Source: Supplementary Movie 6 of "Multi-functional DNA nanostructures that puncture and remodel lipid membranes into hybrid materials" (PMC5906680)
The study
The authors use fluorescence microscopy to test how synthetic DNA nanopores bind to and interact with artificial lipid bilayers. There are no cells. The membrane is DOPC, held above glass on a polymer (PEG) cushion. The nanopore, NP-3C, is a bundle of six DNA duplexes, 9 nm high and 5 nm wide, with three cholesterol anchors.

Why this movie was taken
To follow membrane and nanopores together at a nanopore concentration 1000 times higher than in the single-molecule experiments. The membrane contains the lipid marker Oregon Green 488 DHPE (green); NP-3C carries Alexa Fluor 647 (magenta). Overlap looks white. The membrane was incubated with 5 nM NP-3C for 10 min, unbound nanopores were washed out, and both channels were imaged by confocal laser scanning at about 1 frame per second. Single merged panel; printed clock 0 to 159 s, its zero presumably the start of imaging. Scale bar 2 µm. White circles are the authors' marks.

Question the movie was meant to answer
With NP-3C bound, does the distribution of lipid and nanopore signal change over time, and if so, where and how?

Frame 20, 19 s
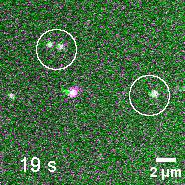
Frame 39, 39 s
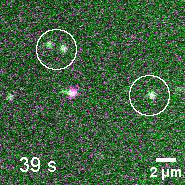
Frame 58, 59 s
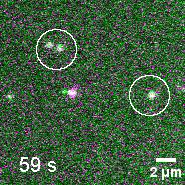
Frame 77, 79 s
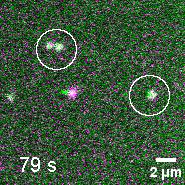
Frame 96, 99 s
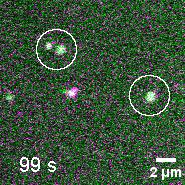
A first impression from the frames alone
Two attached membrane bodies grow about fourfold while equally small neighbours, one only about 1 µm away, do not. Seen: the single circled body widens from about 0.7 to 1.2 µm and the right pair member from about 0.6 to 1.1 µm. Lipid marker and NP-3C rise together in both. The left pair member and the leftmost body stay near the resolution limit, and no new body appears. Established: lipids in a fluid DOPC bilayer mix over micrometres within seconds, so neighbours 1 µm apart should share the same local lipid and nanopore supply. Inference: growth is probably set by each body's connection or history, such as an open neck versus a sealed or merely tethered vesicle, and not by local supply. The start looks like growth of pre-existing sites, so NP-3C could feed defects and not create them.

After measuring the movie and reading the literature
Two membrane blobs swell while close neighbours stay small
On one patch of artificial membrane coated with DNA nanopores, two of five measured blobs roughly triple in lipid and nanopore signal over 159 seconds while an equally small blob about 1 micrometre from one of them does not; why they differ was not tested.

What could not be tested comes first: no single blob in this movie was bleached or imaged in depth, and no movie runs without nanopores or with varied light. Cause therefore stays open.

The observation is real. Of five measured blobs in one field, two grow strongly. The circled single blob gains 3.0-fold in lipid and 2.8-fold in nanopore signal, the right member of the pair 3.2- and 3.7-fold, and both widen from 0.6-0.7 to 1.0 µm. The left pair member, 1.0-1.5 µm away, ends where it began. The leftmost blob gains only 8% in lipid but 50% in nanopore, so it is not fully static. The fading of the planar membrane is smooth and fastest early, which argues against focus drift.

One blob, the single one, is nearly flat until about 71 s and then rises six times faster. The other speeds up more gradually and needs no delay.

The reader proposed connection to the membrane as selector. Movie 8, where a stripe is bleached, gives indirect evidence from other blobs. Six blobs beside the stripe together kept 1.10 of their lipid signal while the surrounding membrane fell to 0.54. Individually, five showed no dip, but just one of these is both bright and unclipped; the sixth dipped to 0.73 and recovered. I infer that some blobs exchange poorly with the sheet. Against a simple version, other static blobs do exchange, and in Supplementary Fig. 6 blobs refill by 10 s yet only some enlarge. Small Movie 6 blobs also keep lipid signal that a sealed body should lose by bleaching. I put connection as main selector at 0.4.

The reader also suggested that nanopores feed existing sites. Movie 6 shows no new blob. In Movie 8 a blind scan found two gaining dots, undetected before bleaching, both in the strongly bleached zone, 23% of the area. Chance gives this about one time in twenty, most other blobs in that zone did not grow, and bleach recovery adds to the gain. It is a lead that light promotes growth, no more. Light-made lipid oxidation adds area in DOPC vesicles with an added photosensitizer.

The paper already reports growth 'in size and number', and Fig. 5a shows this field. New here is the measured contrast between neighbours and the late acceleration of one blob; neither is discussed in the passages read. Decisive tests: bleach growing and static blobs one by one, vary light dose, and repeat without nanopores. With two growing blobs in one field, interest is moderate.

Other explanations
1) Laser exposure triggers growth (0.25; can act together with connection). No dose series or unlit control exists. For: S accelerates about 70 s into scanning, after at least 10 min with NP-3C; in Movie 8 2 of 2 gains above 5.5 sd lie in the strongly bleached zone; in Supplementary Fig. 6 some bodies enlarge inside the bleached circle and none of a trio below it (by eye). Against: the zone is 23% of the area, chance about 0.05 for two of two; most persistent bodies in that zone did not grow; recovery after bleaching adds gain there by itself; a faint pre-bleach peak about 1 µm from one new dot vanished, so movement is possible (many other faint pre-bleach picks also vanished, as noise would); PR shows no clear delay; scavengers and photoprotectants are described. Both dots were near zero before bleaching (100 and 187, noise sd 433) and ended at 3094 and 3934. 2) NP-3C remodelling selected by size, curvature or defect (0.3): both markers rise; no nanopore-free time-lapse. 3) Focus drift on constant bodies (0.07): plane dims in both channels, but plane loss is early and growth late, bodies start compact and bright, PL stays flat. The S-PR residual correlation is -0.05, a weak test since the two channels of S correlate only 0.20. 4) Fusion of small vesicles (0.08): no arrivals or steps seen. 5) Clipping or scaling (<0.03): survives clipped-pixel fits and the mostly unclipped magenta channel.

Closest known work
Nearest: PMC5906680 (source, opened): same movie; growth of protrusions is published. Left as new: the measured contrast between neighbours and the late acceleration of one body. PMC8323123 (opened): light plus an added photosensitizer oxidises lipid, adds area and makes a small bud on DOPC giant vesicles; different dye, vesicle and dose. PMC5824810 (opened): cholesterol DNA origami tubulates about 18% of giant vesicles; uneven response, but free vesicles, not neighbours on a supported sheet. PMC12376574 (opened): DNA condensates wet bilayers and bud vesicles; different mechanism. PMC6682550 (opened): M1 protein deforms free vesicles; distant. PMC6096984 (not opened, abstract): photoswitch gives area gain and budding.

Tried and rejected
Focus drift as sole cause. Clipping as cause. Onset at frame 20: S accelerates near 71 s. A shared onset in both bodies: lipid hinges do not overlap (67-75 and 78-88 s) and PR fits an exponential equally well. Free Gaussian fits in Movie 8 were noisy and took in nanotube and clock text; replaced by masked apertures and a blind gain map, which still include a few nanotube branches. A bleach-corrected claim that L and PL also grow was dropped, as it depends on unknown display offset and exchange. Ten searches gave no report of unequal growth of neighbouring protrusions or light-grown protrusions on supported bilayers; they cover only titles and abstracts in open PMC.

